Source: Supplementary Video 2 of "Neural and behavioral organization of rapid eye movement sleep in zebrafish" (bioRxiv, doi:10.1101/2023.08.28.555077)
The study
The authors track swimming and eye movements of freely swimming larval zebrafish, classify behaviour with a hidden Markov model, and image neural activity with a tracking microscope. Labels used here: "waking state" (not quiescent) and "qREM state" (no swimming, but regular large movements of both eyes).

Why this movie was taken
To view activity through the brain around the switch from wake to qREM. One larva (5-8 days old) expresses a nuclear calcium indicator in neurons throughout the brain (H2B-GCaMP6s, or GCaMP8s in some fish; which one is not stated here). Imaging was at 2 volumes/s; images were registered to correct for motion. Each of the 18 panels is one slice, dorsal to ventral, reading left to right and top to bottom. Colour is fluorescence change (ΔF, -100 to 100) relative to mean wake activity in the 2 min before qREM onset: red above, blue below, white no change. Data are averaged over 3 transitions in this fish. The printed clock runs from -120 s to 178 s, with 0 apparently qREM onset. Scale bar 100 µm.

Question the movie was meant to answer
Does neural activity differ between wake and qREM, and if so where, in which direction and when?

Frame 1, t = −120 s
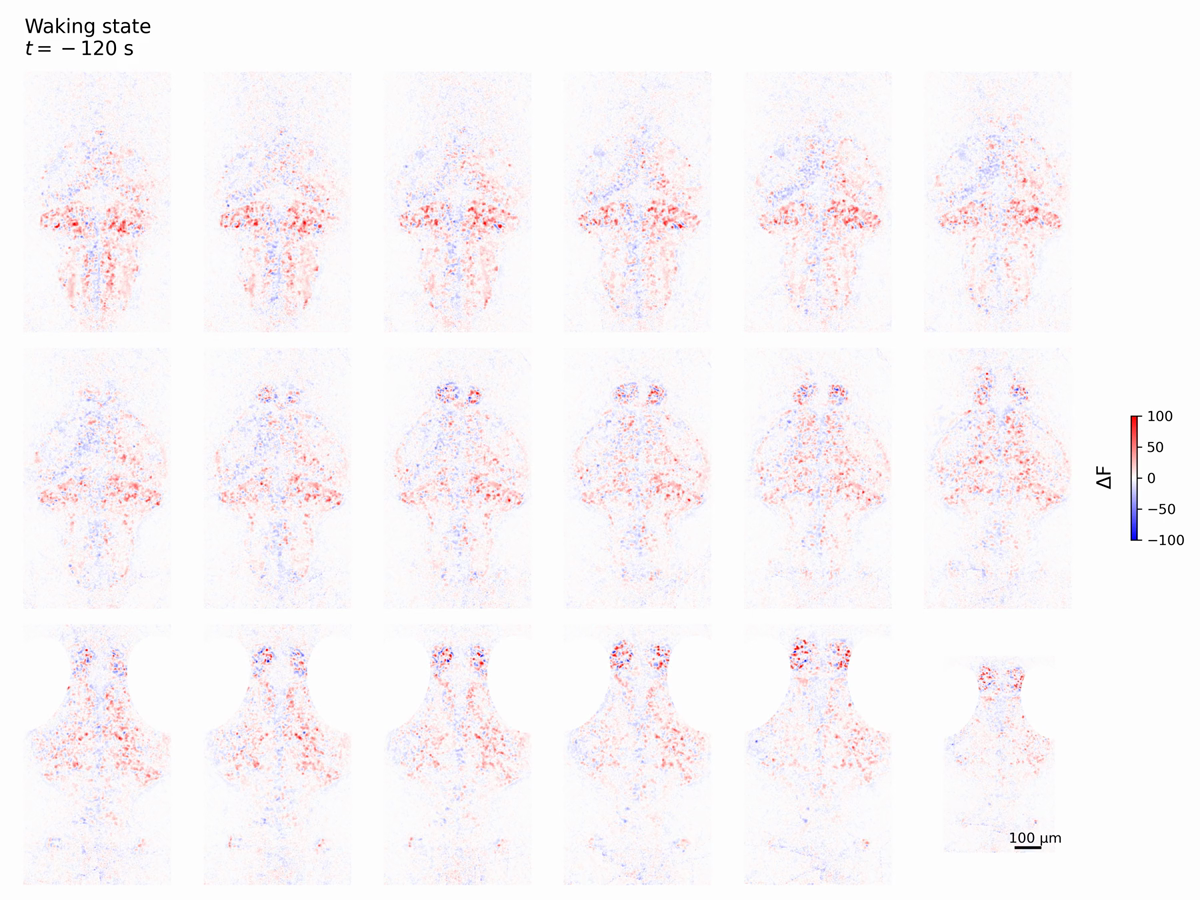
The larval zebrafish brain is small and transparent enough for neurons to be followed almost brain-wide, from the forebrain through the optic tectum and cerebellum to the hindbrain. Spiking lets calcium into a neuron, and the nuclear GCaMP brightens as that calcium reaches the nucleus, so the signal reports activity over seconds, not single spikes. In the awake larva, as known from other work, the tectum processes vision, the cerebellum helps calibrate movement, and hindbrain circuits drive swimming and eye movements. The experiment asks how these populations change when swimming stops but large eye movements continue.

The animal is now awake, two minutes before qREM, and its activity is uneven. Cerebellar neurons, in the transverse band behind the tectum, are well above their wake mean on both sides, as are lengthwise columns of dorsal hindbrain. Part of the tectum on one side lies slightly below. The cerebellar and hindbrain excess probably reflects recent swimming or arousal, though no behaviour is shown. The paired rostral clusters, probably olfactory tissue, mix rises and falls, which could partly be residual motion. Because this moment belongs to the baseline, these are fluctuations within wake, averaged over only three transitions, and not yet a state change.

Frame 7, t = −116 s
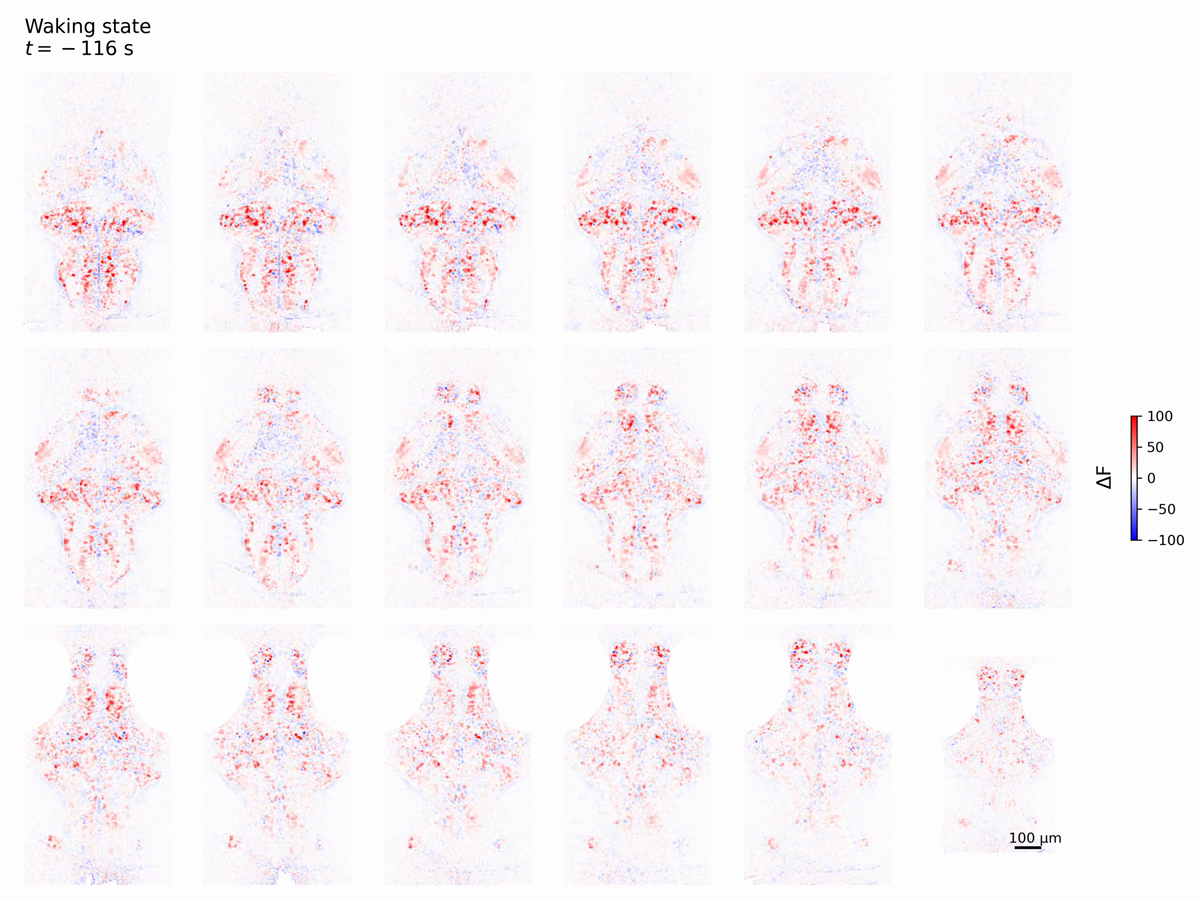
The awake brain moves into a broader bout of activity, with motor regions and forebrain above their wake mean together. Cerebellar neurons stay high, while the hindbrain columns strengthen and now extend into deeper slices that were near or below the mean four seconds ago. Paired medial forebrain groups behind the rostral clusters, probably telencephalon, also brighten, mostly within the first two seconds. A rise this fast across connected regions probably reflects swimming or a brief arousal. Cells along the hindbrain midline do the opposite and stay below their wake mean while the columns beside them peak, so they may quieten during movement. Thin rises and falls along the hindbrain edges suggest residual movement, so single bright nuclei there are less trustworthy than the regional changes.

The tectum behaves differently. Its one-sided dip has largely gone, so it was transient, and a patch of lateral tectum rises first on one side and then on both while medial tectum falls slightly. The patches look diffuse, so they may include blurred light or weak signal from neuropil, where retinal axons end. Changing visual input could drive them. All of this is still wake variability, which any qREM change must exceed.

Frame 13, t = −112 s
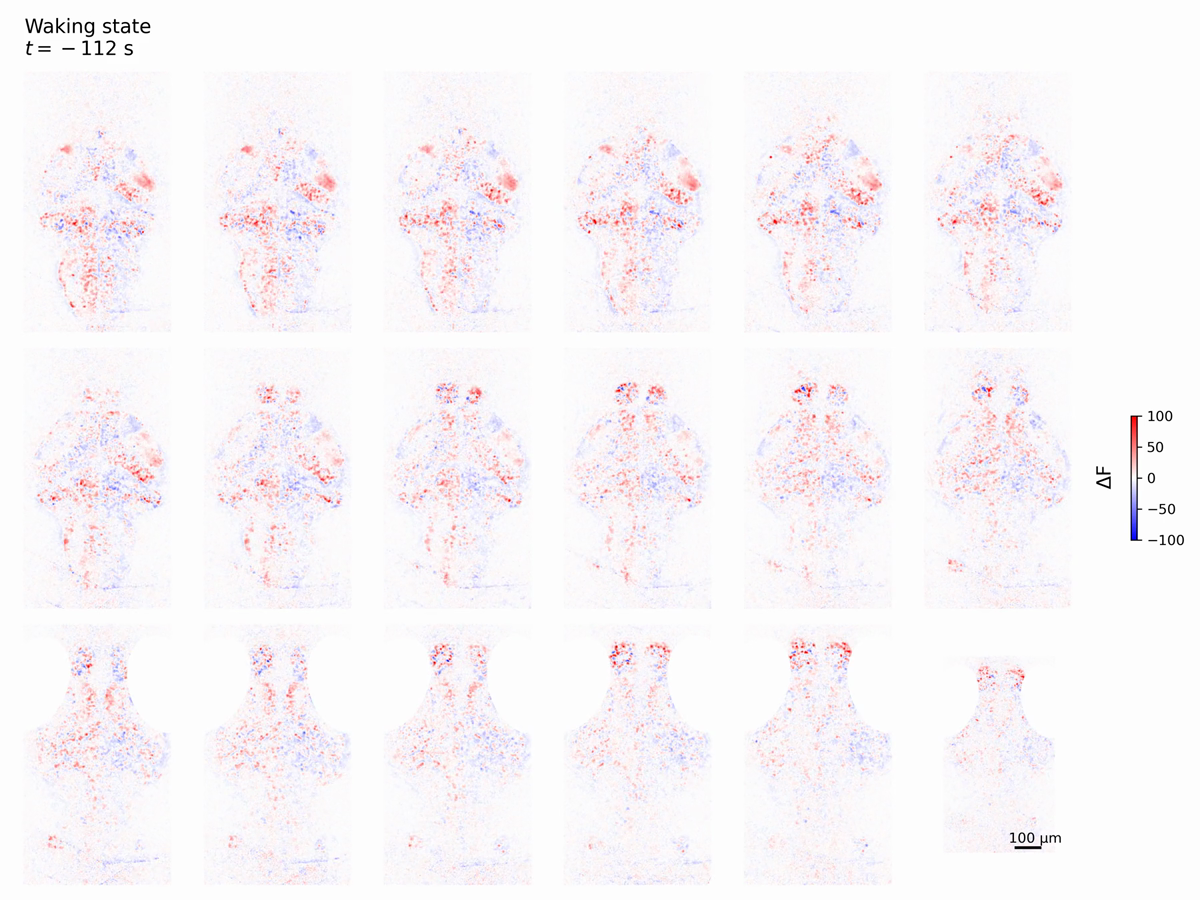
The awake brain's symmetric bout breaks into a left-right imbalance, as would be expected if the larva were turning or shifting its gaze. Within two seconds, cerebellar and dorsal hindbrain neurons on one side drop towards or below their wake mean while those on the other stay high, and then both sides weaken further. In other work, paired anterior hindbrain populations alternate and bias turns and gaze to their own side, so such a circuit probably contributes here.

Tectum on the side opposite the active hindbrain brightens most, first in the diffuse lateral patch and then strongly in nuclei along its caudal margin. Because each tectum sees mainly through the opposite eye, this could be a stimulus that prompts orienting, or the new view after a turn. The telencephalic rise fades. The one-sided fall is fast for nuclear calcium and reaches deep slices diffusely, so head tilt may exaggerate it. This is still wake variability, possibly dominated by one of the three recordings.

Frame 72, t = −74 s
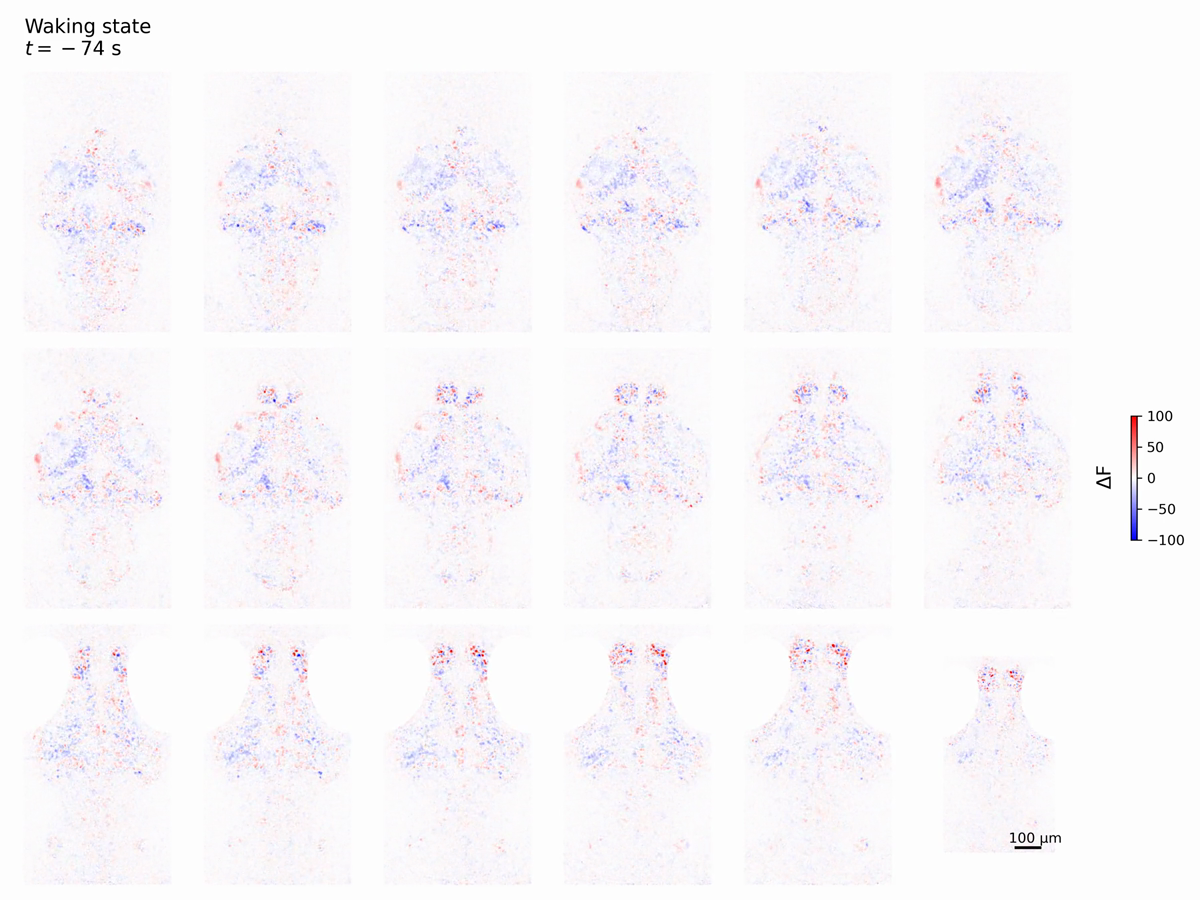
The awake brain leaves its strong bout and settles towards its wake mean, but its two sides keep trading places. The left-right imbalance outlasts the bout: paired medial groups near the cerebellum, probably anterior hindbrain, stay high on one side and low on the other until about −98 s. By −94 s both are slightly low, and from about −84 s the sides reverse, most clearly at −78 s, before weakening again by −74 s. Such slow alternation fits turning circuits known from other work, in which runs of same-sided turns switch at random [PMC4841782]. The reversal also spans tectum and deeper slices, so head tilt may contribute, and averaging blurs the timing.

Cerebellar neurons are now mixed, mostly slightly below the mean. Since the early bout raised that mean, this may be ordinary quiet between swims rather than inhibition. Deep midline hindbrain cells instead lie slightly above theirs during this pause.

Tectum varies on its own course: a rostrolateral patch and caudal nuclei rise on one side around −92 to −90 s, rostral nuclei of the other side follow at −88 to −84 s, and the first side then stays diffusely low from about −82 s, probably following changing visual input. None of this yet shows a steady approach to qREM.

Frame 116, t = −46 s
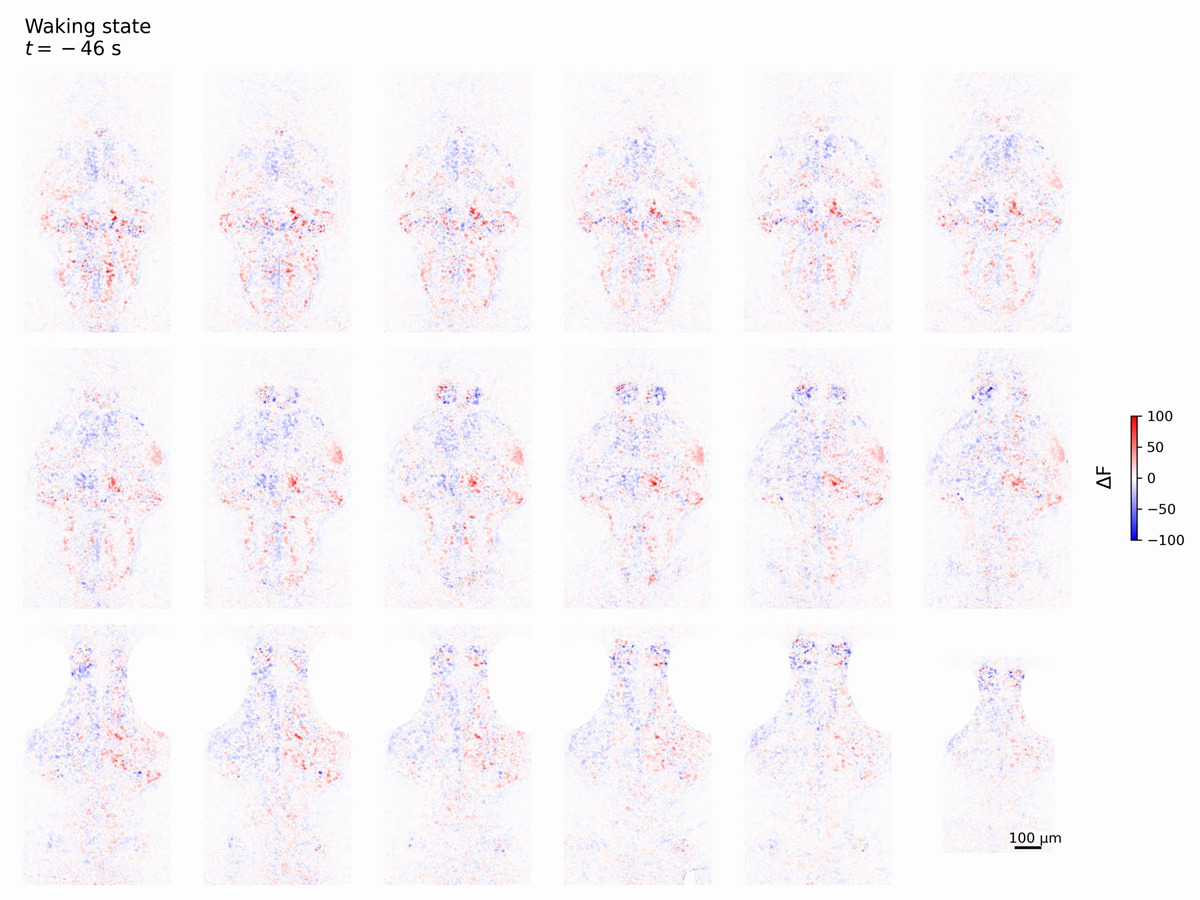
The awake brain passes through a quieter spell and then restarts its motor circuits, so wake still alternates between bouts and pauses. The quiet is uneven: around −68 to −64 s cerebellum and hindbrain dip on one side, while the other side's hindbrain and the midline lie slightly above their wake mean and a dorsal forebrain group, probably pallium or habenula, briefly rises. Both hindbrain columns and much of the cerebellum climb abruptly between −48 and −46 s, fast enough to suggest a swim or arousal. Hindbrain midline cells fall at the same moment, as they were low in the first bout. The paired medial anterior-hindbrain groups again take opposite signs, with the same-sided bias in deeper slices. A recurring imbalance fits a turning or gaze circuit, though head tilt could add to it.

Tectum follows a separate course during the pause: a diffuse lateral patch on one side brightens by −60 s, and the neighbouring nuclei peak near −58 to −54 s and fade. That order fits retinal input reaching neuropil and then tectal neurons. The lateral tectal patch now bright lies on the active hindbrain's side, opposite to the first bout's pairing, so tectum and hindbrain are not coupled in one fixed way. Nothing here yet marks qREM.

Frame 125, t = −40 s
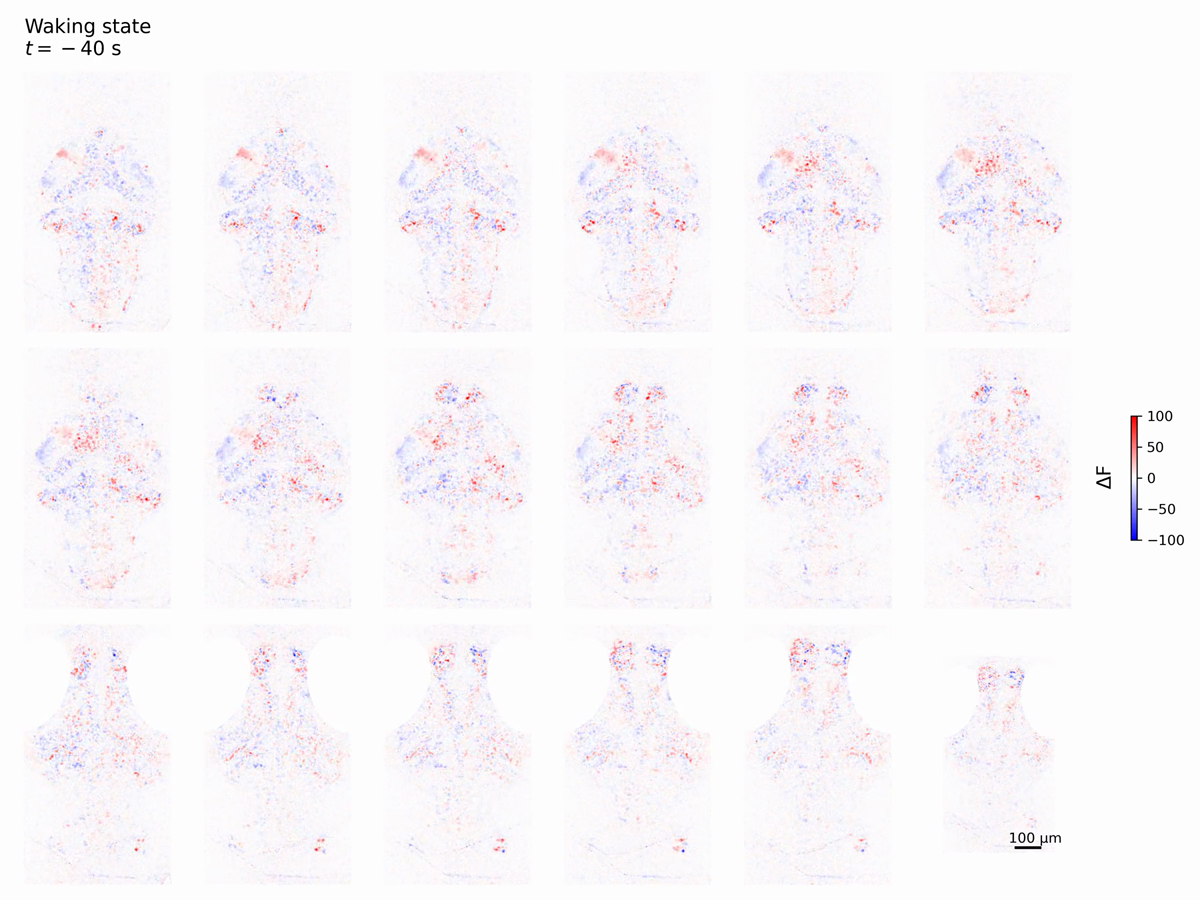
The awake brain completes its motor bout and takes in what is probably a new view. Cerebellar and dorsal hindbrain neurons peak near −44 s, then the hindbrain falls quickly, one side dropping below its wake mean while the other stays slightly above. The medial anterior-hindbrain groups keep the same opposed signs but weaken, so this turning or gaze-related imbalance again outlasts the bout.

Around −42 s the tectum switches sides. The lateral patch on the active hindbrain's side fades as a diffuse rostral patch rises in the opposite tectum, next to a lateral zone that falls; neighbouring tectal nuclei brighten strongly by −40 s. This repeats the earlier patch-then-nuclei order, fitting retinal input driving tectal cells. Rostral tectum maps frontal visual space in other work, so the larva's turn may have brought something ahead of it. Thin edge signals also appear at the switch, so some of the abruptness may be movement. This is still ordinary wake activity.

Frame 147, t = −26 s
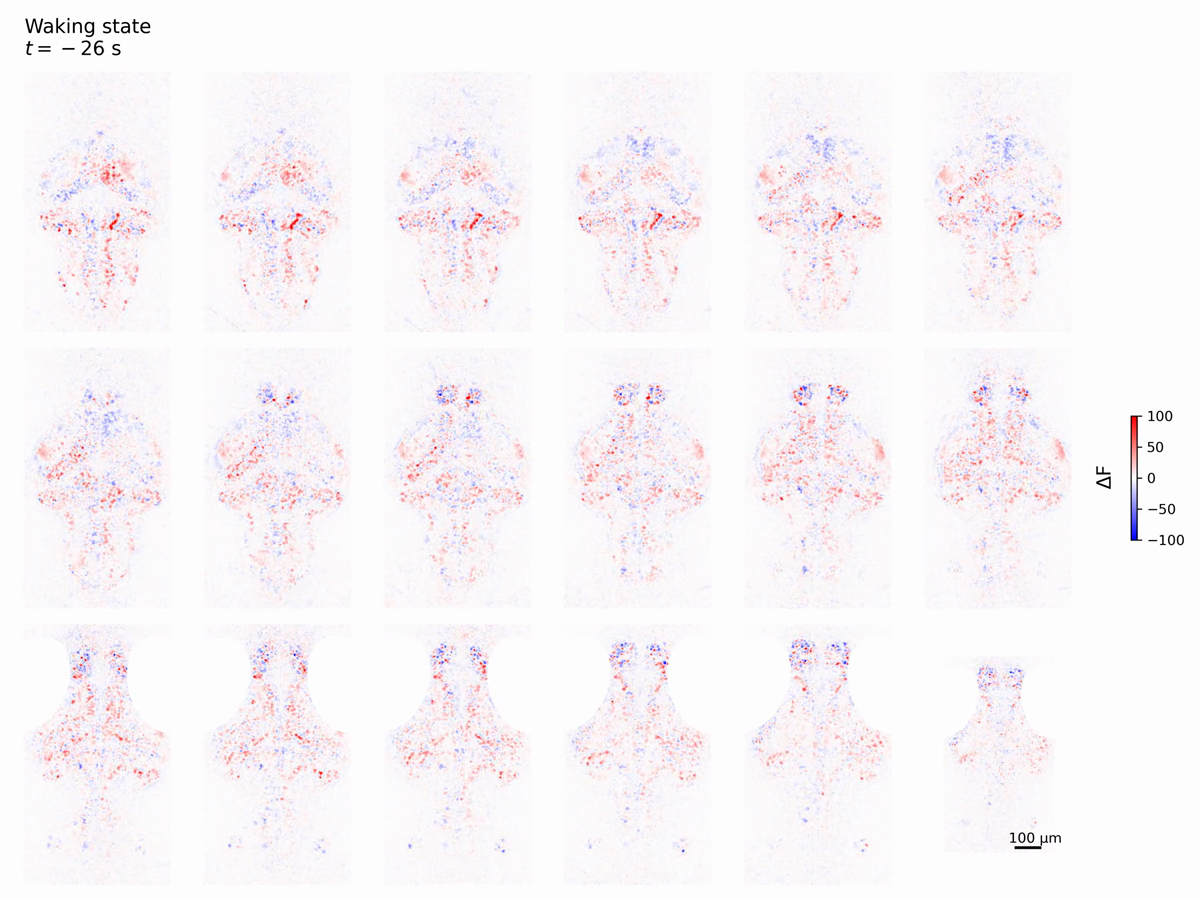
The awake brain runs another pause-and-restart cycle, with no steady descent towards qREM. The turning-related imbalance survives in cerebellum and hindbrain until about −34 s, then gives way to a dip on both sides of the hindbrain, deepest near −32 s. By −26 s both hindbrain columns and most of the cerebellum are above their wake mean, and deeper regions and medial ventral forebrain rise too, probably with a swim or arousal. A compact group in medial cerebellum on one side, active since about −44 s, keeps climbing right through the hindbrain dip, so cerebellar neurons do not all follow the hindbrain.

In the tectum with the earlier rostral response, active nuclei shift caudally along the cell layer, while the lateral patch turns from low to high. Because tectum maps visual space front to back in other work, this could be a stimulus drifting rearward past the opposite eye. The other tectum answers separately, with rostromedial nuclei and a diffuse patch rising from about −34 s and strong at −32 to −26 s, so both eyes probably see change. Dorsal forebrain falls and stays low during the restart, so it is not simply following motor activity.

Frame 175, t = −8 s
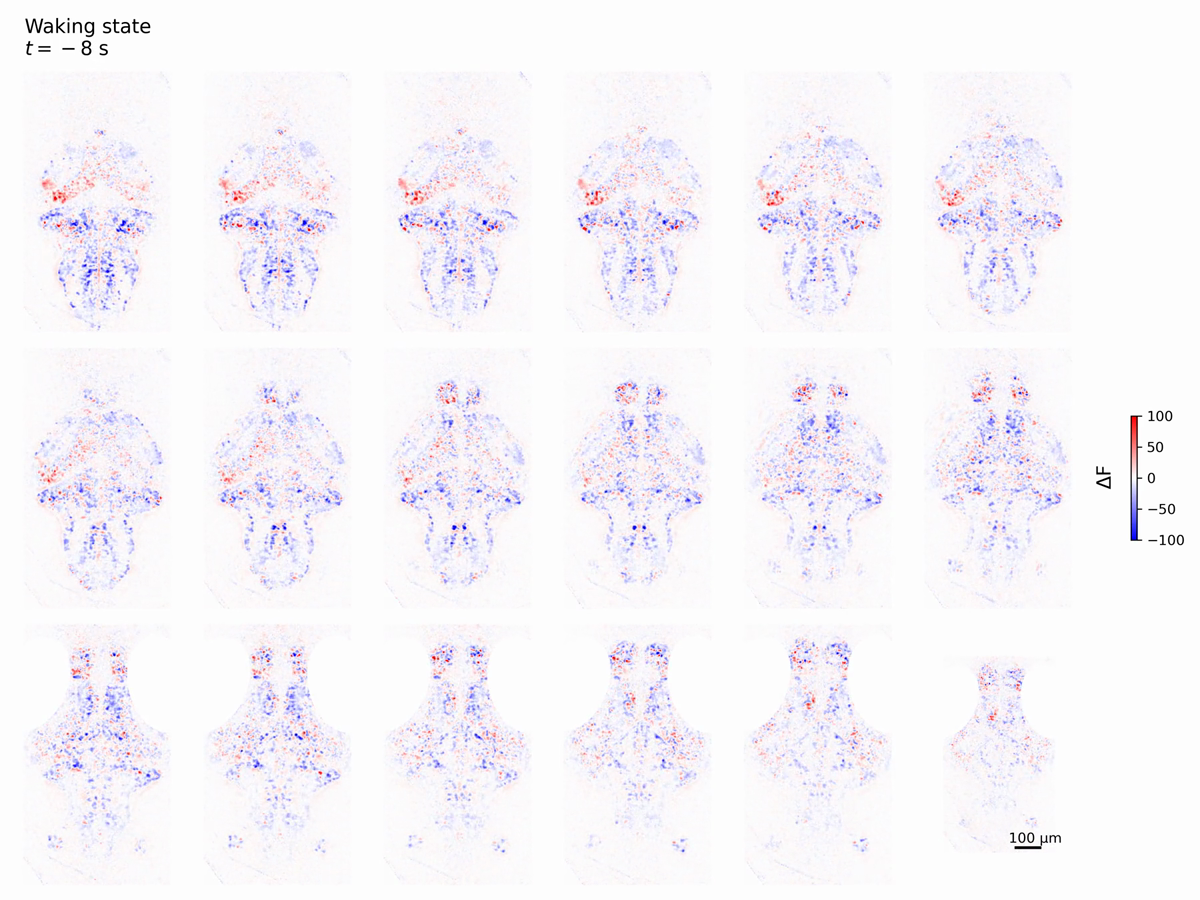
The brain now drops from a motor bout into the deepest and broadest quiet spell so far, the first plausible approach to qREM. Cerebellum and hindbrain peak at −24 to −22 s. The one-sided medial cerebellar group then fades by −16 s, while medial cells on the other side stay high until about −16 s. Hindbrain columns pass below their wake mean at about −16 s, most cerebellum and telencephalon follow by −12 s, and all are still falling at −8 s. Unlike earlier turning-related dips, this fall is nearly symmetric. A matched pair of medial hindbrain groups dims especially strongly, though their identity is uncertain.

Hindbrain midline cells move the opposite way. They are lowest during the bout, then climb as the columns fall; caudal ones are above their mean by −10 s and a deep group near the isthmus just reaches it at −8 s. They also dipped in earlier bouts, which suggests neurons that fire when swimming stops, as raphe neurons do in other work [PMC13384494].

Rostral tectum brightens at −20 to −16 s, mainly on one side, and then the other tectum's caudolateral patch and nuclei rise from −14 s, peak near −12 s and remain active, fitting visual drive. An ordinary, longer pause between swims remains possible.

